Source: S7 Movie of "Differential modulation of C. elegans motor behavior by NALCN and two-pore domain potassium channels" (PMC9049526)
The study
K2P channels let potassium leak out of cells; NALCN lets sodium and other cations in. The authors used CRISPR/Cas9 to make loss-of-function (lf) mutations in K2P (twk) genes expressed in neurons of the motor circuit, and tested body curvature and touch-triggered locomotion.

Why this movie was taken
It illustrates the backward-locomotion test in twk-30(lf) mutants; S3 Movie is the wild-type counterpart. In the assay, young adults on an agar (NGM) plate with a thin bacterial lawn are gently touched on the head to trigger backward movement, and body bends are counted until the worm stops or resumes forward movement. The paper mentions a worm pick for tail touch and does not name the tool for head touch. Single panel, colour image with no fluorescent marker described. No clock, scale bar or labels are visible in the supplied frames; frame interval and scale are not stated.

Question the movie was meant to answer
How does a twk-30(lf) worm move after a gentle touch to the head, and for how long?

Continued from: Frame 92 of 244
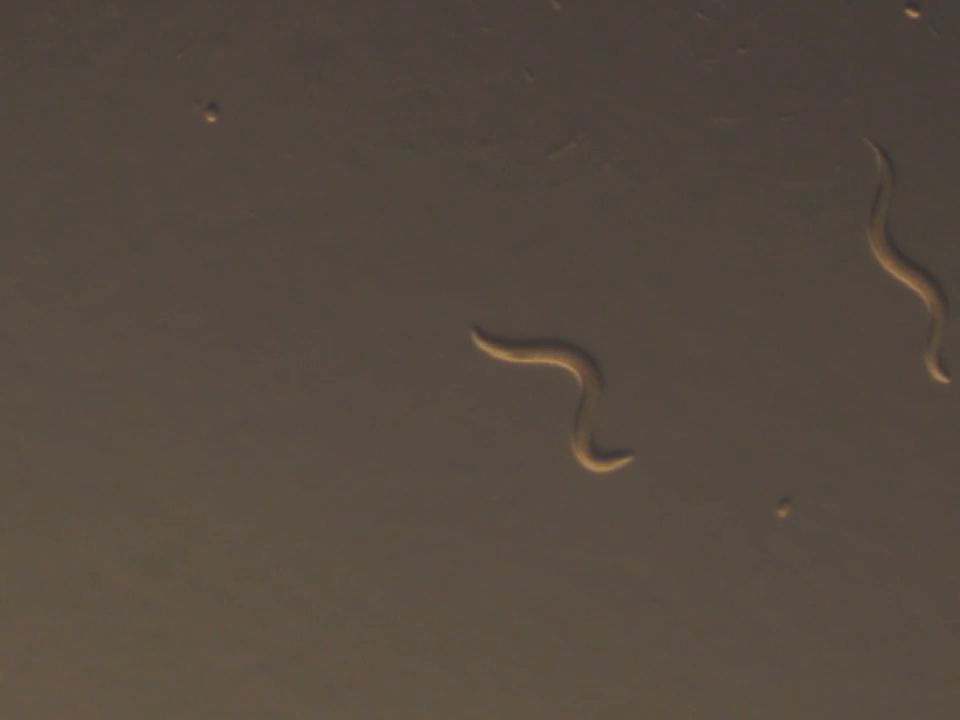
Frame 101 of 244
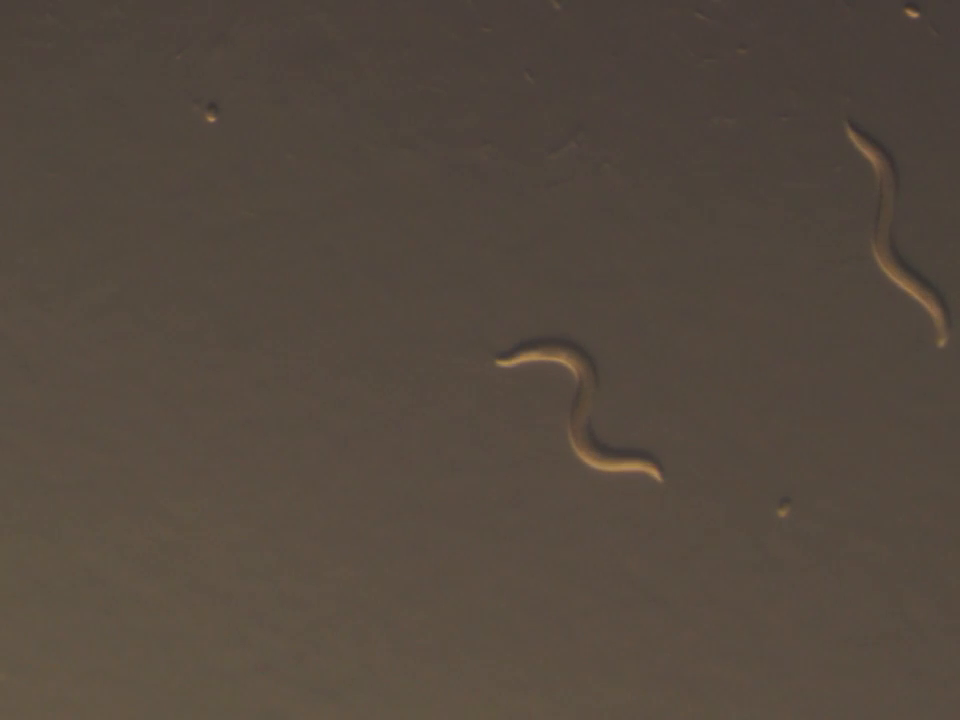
The touched mutant's motor circuit switches sides again, so the escape continues without a lasting stop. Its leading end slides out of its hook, straightens, then turns its tip the opposite way, as contraction presumably passes to the opposing muscle while D-type inhibition releases the shortened side. Older bends hold nearly still on the agar, so the wave still runs toward the presumed head, which straightens and then curls with the large bend arriving behind it.

The untouched worm now reverses without visible contact. Its front end straightens briefly, then draws back while its thin tail takes the lead along new ground. Its command circuit has probably shifted spontaneously from AVB-biased forward drive to AVA and A-type backing drive; an unseen stimulus is possible.

Its tail thread is plain as the reversal starts and then fades from view as that same end takes the lead, so how pointed a worm's end looks depends partly on posture and lighting. If it shares the genotype, spontaneous backing also works without TWK-30.

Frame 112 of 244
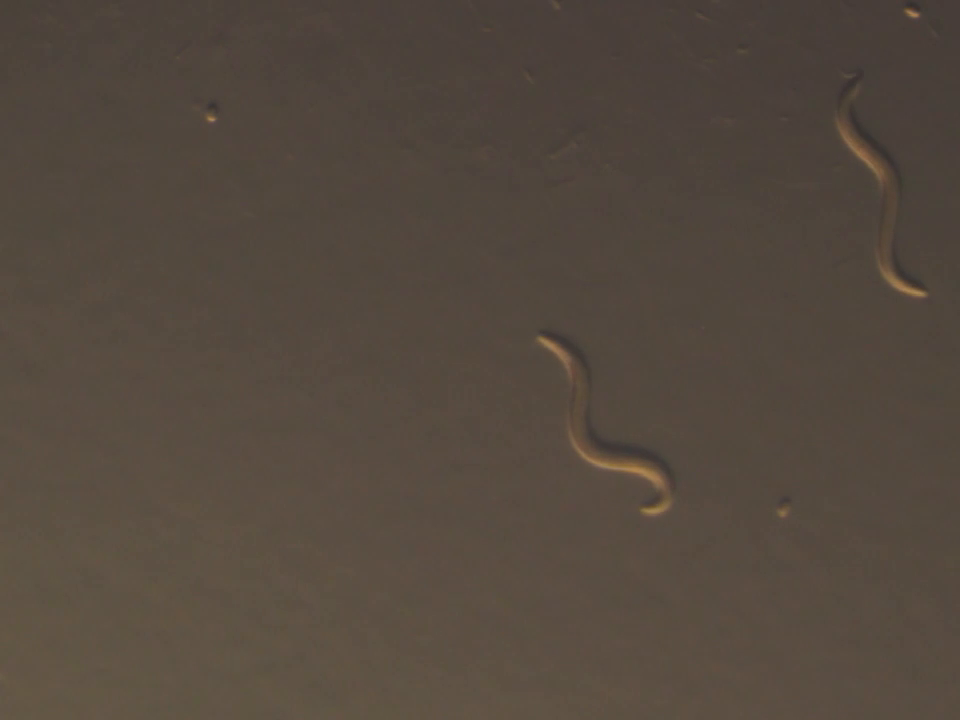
The touched mutant's motor circuit is still sustaining the escape and deepening the bend that began as last interval's tip turn. The leading end, presumed tail, slides on and curls steadily into a tight hook. More muscle on its inner side is probably contracting under A-type drive while D-type inhibition relaxes the outer side. The mid-body bends stay nearly fixed on the agar. The presumed head at first withdraws through its old curve, then late and abruptly straightens across it, shifting about a body width off track. This looks more like a change in muscle activity than passive following, though slipping is possible, so the head is probably not fully quiet during backing.

The untouched worm also keeps backing, its very thin tail tip advancing and turning to a new side. That thread shows again while the tail leads, confirming that this worm is backing; the touched worm's hooked tip also narrows, as a leading tail should. With both reversals unfinished, duration remains open.

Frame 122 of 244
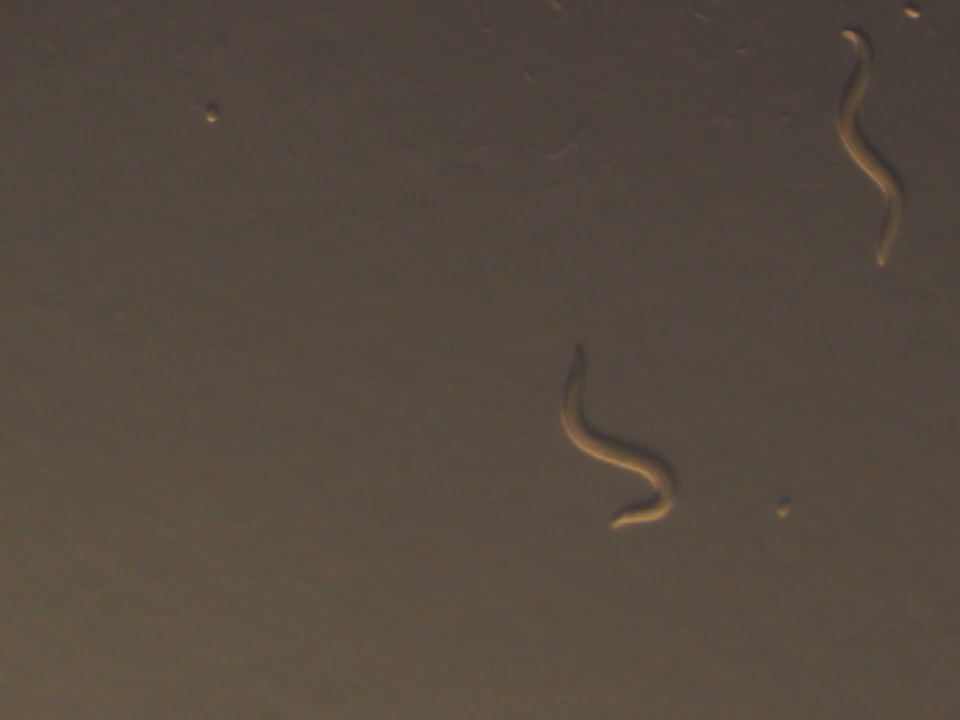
The touched mutant's motor circuit starts releasing its tight tail bend, so backing continues. The leading end slides forward out of its hook and lengthens it; late on, the tip straightens and tilts toward the other side. Inner-side muscle there is probably relaxing as drive passes to the opposing side. The mid-body bends hold nearly still on the agar.

The presumed head moves differently: it first swings sideways by more than a body width, then withdraws and curves with the large bend arriving behind it. Such a swing before withdrawal strengthens the case for active muscle change, probably the body wave reaching the head. Head bending is therefore not fully suppressed. In the study's wild-type backing movie the head also curls as bends reach it, so this is not peculiar to TWK-30 loss.

The untouched worm also keeps backing, its trailing end withdrawing close to its old track and its leading end bending to a new side. Its leading tail looks blunt now only because the thin thread seen there just before is no longer visible in this posture.

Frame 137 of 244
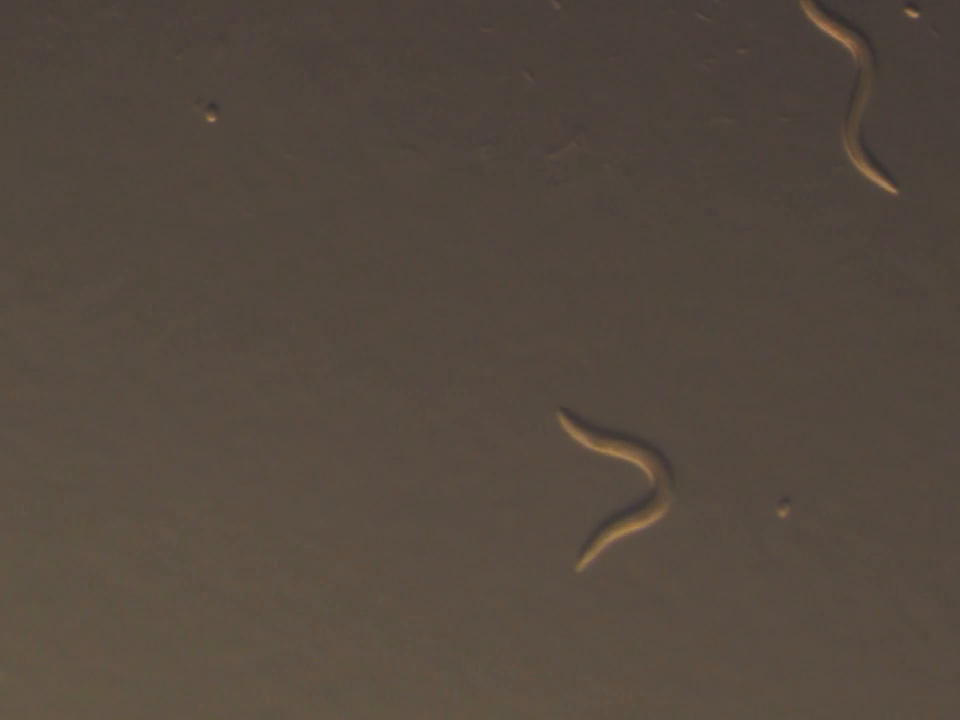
The touched mutant's motor circuit completes another switch of sides, so backing continues. Last interval's tilted tip becomes a shallow opposite bend as the leading end, presumed tail, slides steadily into new ground. Drive has probably passed to the opposing muscle while D-type inhibition releases the side that had formed the hook. The strong bend behind it stays almost fixed on the agar and now lies mid-body, so the wave still runs headward.

The presumed head first curls farther toward the inner side of the bend it is withdrawing through, then uncurls and ends close to its old track. A curl that tightens and releases during withdrawal suggests changing muscle activity rather than purely passive towing, but the excursion is small and brief.

The untouched worm also keeps backing, its leading end passing out of view and its trailing end retracing the body's curve. The touched worm's alternation is sustained but slower: it now slides along its body at roughly three quarters of its early rate, if frames are evenly spaced. The backing drive may therefore be waning gradually, without failing. Its reversal is unfinished, and its length cannot yet be attributed to TWK-30 loss.

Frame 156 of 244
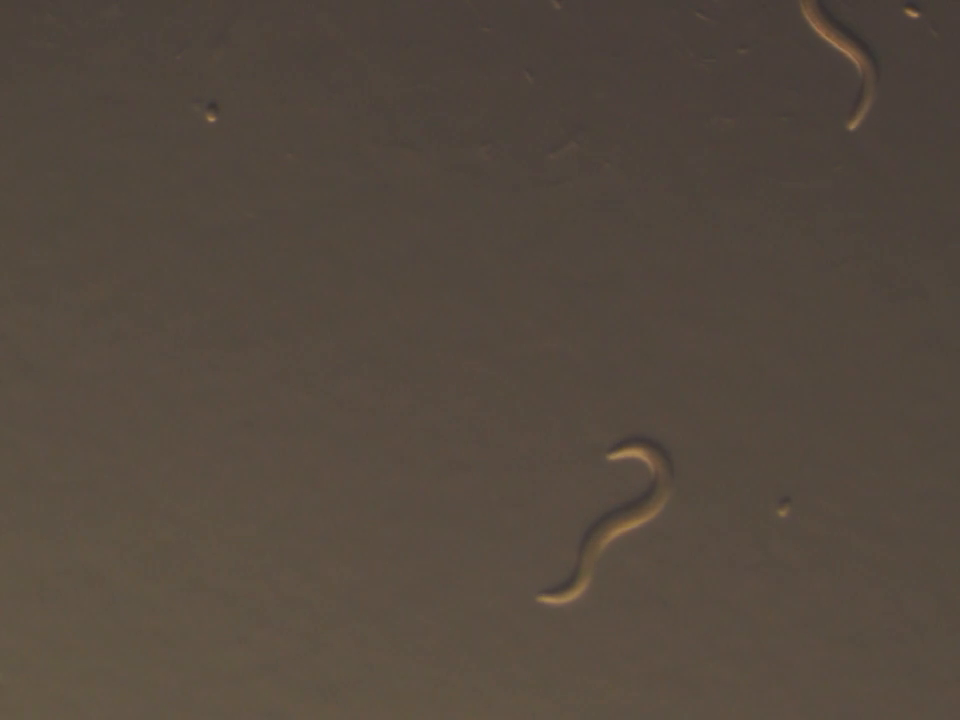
The touched mutant's motor circuit adds another half-cycle, so the reversal persists. The leading end, presumed tail, slides on while its shallow bend deepens; late on, its tip turns back the other way, as contraction presumably passes again between dorsal and ventral muscle. The newest bend therefore shifts toward the trailing end, and the large bend ahead of it stays nearly fixed on the agar.

The presumed head first withdraws with its tip curved the old way, then quickly curls about a body width inside its track and tightens as the large bend reaches it. Repeated curling on the arriving bend's side favours the body wave spreading into head muscle over independent head searching.

The untouched worm also keeps backing, its trailing end staying close to its track. Both trailing ends move fastest at the same moment, probably from uneven frame timing, so I should not have used abruptness alone as evidence of active head movement.

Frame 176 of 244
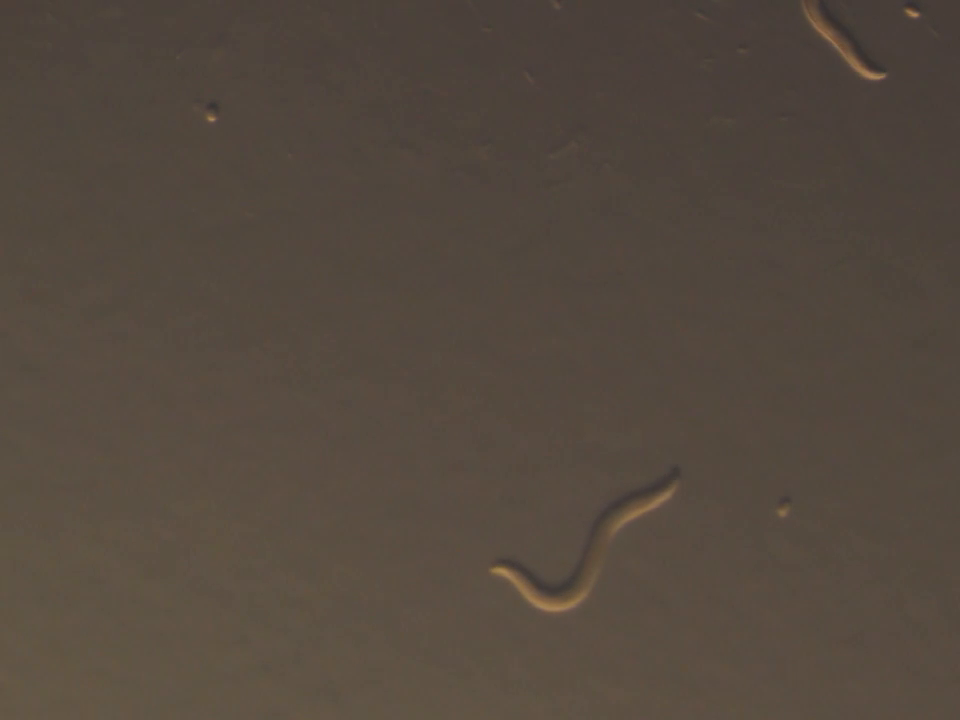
The touched mutant's motor circuit is still driving backing, completing one tail bend and starting the next. The leading end, presumed tail, slides on as last interval's tip turn grows into a deep U. Its tip then straightens and turns the opposite way, as contraction presumably passes to the opposing muscle while D-type inhibition releases the shortened side. The mid-body bends stay nearly fixed on the agar, so the wave still runs headward.

The presumed head first withdraws and uncurls, then swings outward by about a body width while the tail barely advances, and only afterwards resumes withdrawing. Towing or uneven frame timing alone explains that poorly; more probably the muscle that curled the head relaxes as the opposite half-wave arrives, though slipping could contribute.

The untouched worm also keeps backing, its trailing end turning to the opposite side just off its old track. Head bending during backing is therefore not peculiar to touch. Alternation stays orderly, but the touched worm keeps slowing: a half-cycle now takes about 26 frames, against about 18 early in the reversal. Neither reversal has ended, so duration remains open.

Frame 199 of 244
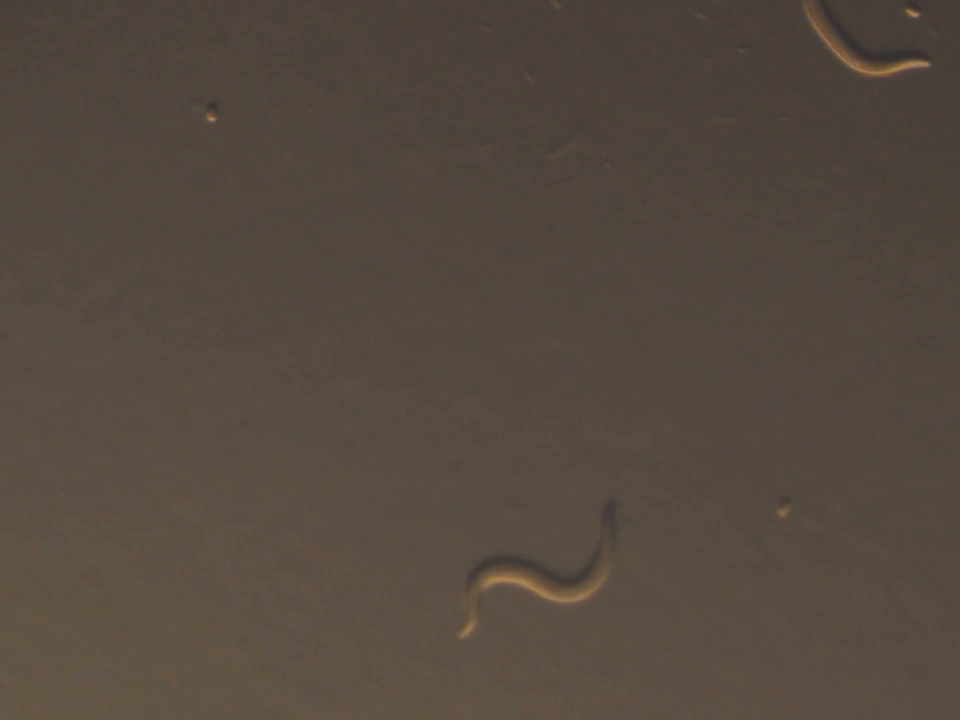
The touched mutant's motor circuit is still backing, while the untouched worm's circuit has apparently returned to forward drive. In the touched worm, last interval's tail-tip turn grows into a hook and then a longer bend as more body slides into it, before the tip turns the opposite way. Contraction has presumably passed between dorsal and ventral muscles again, and the deep U behind, nearly fixed on the agar, shifts toward the presumed head.

That head first swings about a body width and curls opposite to the U, then uncurls while withdrawing and finally bends with the U as it arrives. This ordered alternation supports the body wave entering head muscle.

The untouched worm's visible end now advances steadily into new ground along a fresh bend, so its spontaneous reversal has probably ended through a switch from AVA- to AVB-biased drive. Only the touched worm's backing remains unfinished, but different triggers and start times prevent attributing that to touch or TWK-30 loss.

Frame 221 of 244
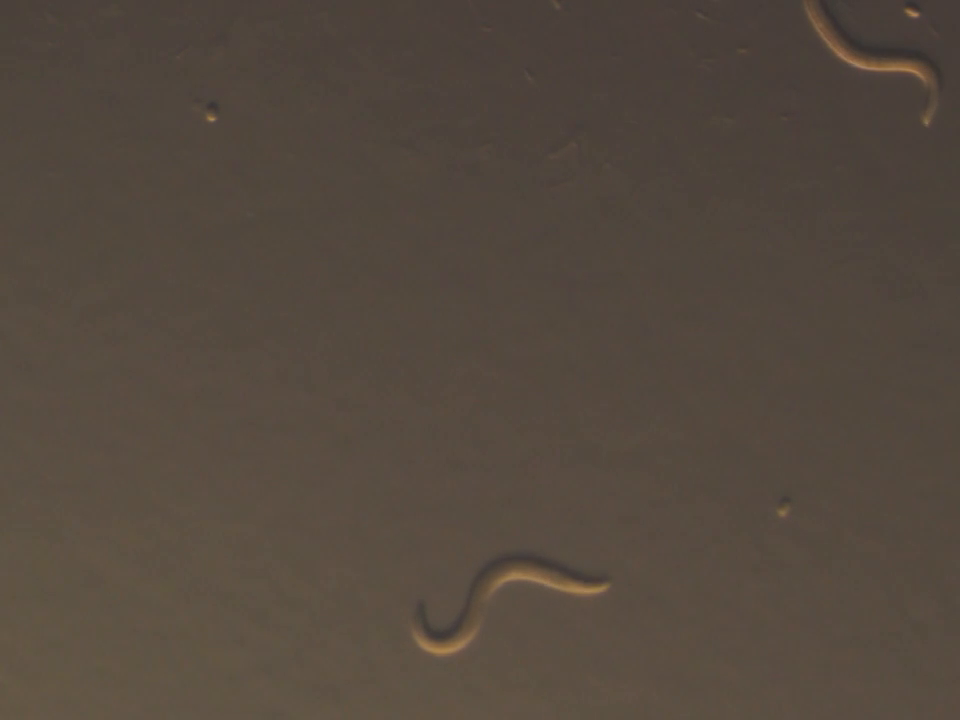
The touched mutant's motor circuit is still backing. The leading end, presumed tail, slides on without a visible stop, and its slight tip turn grows into a tight U. Contraction on the new inner side has probably recruited more muscle under A-type drive, while D-type inhibition relaxes the opposite side. The two bends behind stay nearly fixed on the agar, so the wave still runs headward.

The presumed head first curls farther into the arriving bend while withdrawing, then straightens across it, its tip moving faster than the tail advances and passing just outside the old track before withdrawing again. Curling with a bend and releasing as that bend reaches the end repeats the earlier sequence, strengthening the view that the body wave enters head muscle.

The untouched worm's visible end keeps advancing and turns into a new bend, supporting its return to forward drive. The touched worm's reversal has outlasted that worm's later spontaneous one, but only a wild-type comparison could link this to TWK-30 loss.

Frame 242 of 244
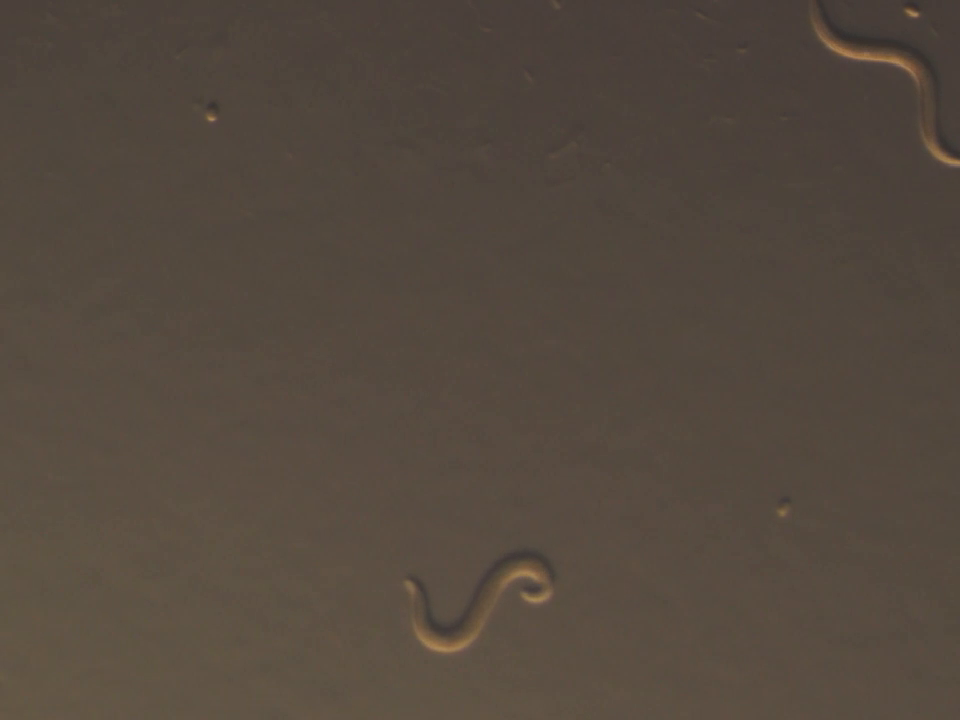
The touched mutant's motor circuit has apparently stopped backing, and the animal folds its presumed head into a deep bend. The tail first slides out of its U, its tip tilting slightly outward, and comes to rest by about frame 231; the other end keeps curling for several more frames until it tucks back beside the body. The untouched worm is still crawling forward during most of this, so uneven frame timing does not explain the halt. In the last few frames nothing moves in either worm, so that final stillness says nothing about behaviour.

In wild type, touch-evoked reversals of four or more body bends most often end in an omega turn (PMC3614513): a steep ventral head bend, in which SMD and RIV neurons are implicated, as forward movement resumes. This is probably its start, though neither ventral identity nor a completed turn is visible. The curl tightens the arriving bend, but continuing after the tail stops suggests added head drive. It also favours the head assignment.

Backing thus spanned most of the movie, with ten tail side-switches counting the first hook at release, and slowed before it ended. Whether TWK-30 loss lengthened it requires replicate comparison with wild type.

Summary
In wild type, gentle head touch shifts command interneurons toward AVA-led backing. A-type motor neurons then excite muscle on one side while D-type neurons relax the other, so bends start at the tail and travel headward. Normally, K2P potassium leak restrains excitability and NALCN's sodium leak raises it.

The *twk-30(lf)* worm was in contact with the tool at frame 1; its tail began to extend by about frame 9, and its head came free at about frame 11. By frame 19 the tool was gone, so its own circuit sustained the movement. Until about frame 231 the tail formed bends on alternating sides, ten side-switches counting the first hook at release. Older bends stayed almost fixed on the agar as the body slid through them. Backing never visibly stopped but slowed: half-cycles lengthened from about 18 frames (before frame 100) to about 26 (after frame 130), and sliding speed fell by about a third. The tail then halted and the presumed head folded deeply until about frame 239, probably beginning an omega turn; the last few frames are still.

An untouched worm crawled forward, began reversing near frame 95, and resumed forward movement near frame 178. Time in seconds is unknown; neuronal activity was inferred.

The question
The movie answers this partly. The touched *twk-30(lf)* worm retreats with coordinated, alternating bends for roughly 220 frames, from about frame 9 to about 231. Frames 1 and 19 show touch and early withdrawal; 82 and 137 show continued alternation farther along the plate; 242 shows the terminal fold. Ten tail side-switches is a count from this movie, not necessarily the authors' body-bend score.

Head identity rests on the touch, the caption, the thin tail-like thread on the leading tip near frame 9, and the final fold. Tip outline in single frames is a poor guide, because such a thread fades from view in some postures.

The wild-type counterpart (S3 Movie) backs for about 100 frames with about five tail switches, at a similar early rhythm of about 20 frames per half-cycle, then makes a similar deep fold that goes on to close. The mutant's filmed reversal is thus about twice as long. This suggests a longer reversal but does not establish one: the wild-type touch is not in view, so the start may be missing, frame intervals are unstated, and each movie follows one touched animal. Replicate counts are needed.

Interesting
1. The reversal slowed by about a third before it ended, while its bend order stayed intact. The slowing is fairly certain if frames are evenly spaced; waning AVA or A-type drive is a guess. Track bend frequency through reversals in wild type, *twk-30(lf)* and neuron-specific rescue, with AVA calcium imaging.

2. The presumed head repeatedly curled and uncurled during backing, often with the arriving bend. The S3 wild type does this too, so incomplete tyramine-dependent head suppression in the mutant need not be invoked; the body wave probably enters head muscle. Compare head angle with neck curvature across genotypes, including tyramine-deficient *tdc-1* worms.

3. The head kept curling after the tail stopped (about frames 231–239), as in the S3 wild type, suggesting that backing and turning drives are separable. I am moderately confident of an omega turn, but its completion and ventral direction were not seen. Record longer, score vulval side, and image or silence SMD and RIV.

4. The untouched worm reversed for roughly 80 frames without visible contact. If it is also mutant, its backing state may be unusually stable; vibration or normal variation could also explain it. Confidence in the reversal is high, in any TWK-30 link low. Compare spontaneous reversal rates and durations with wild type.

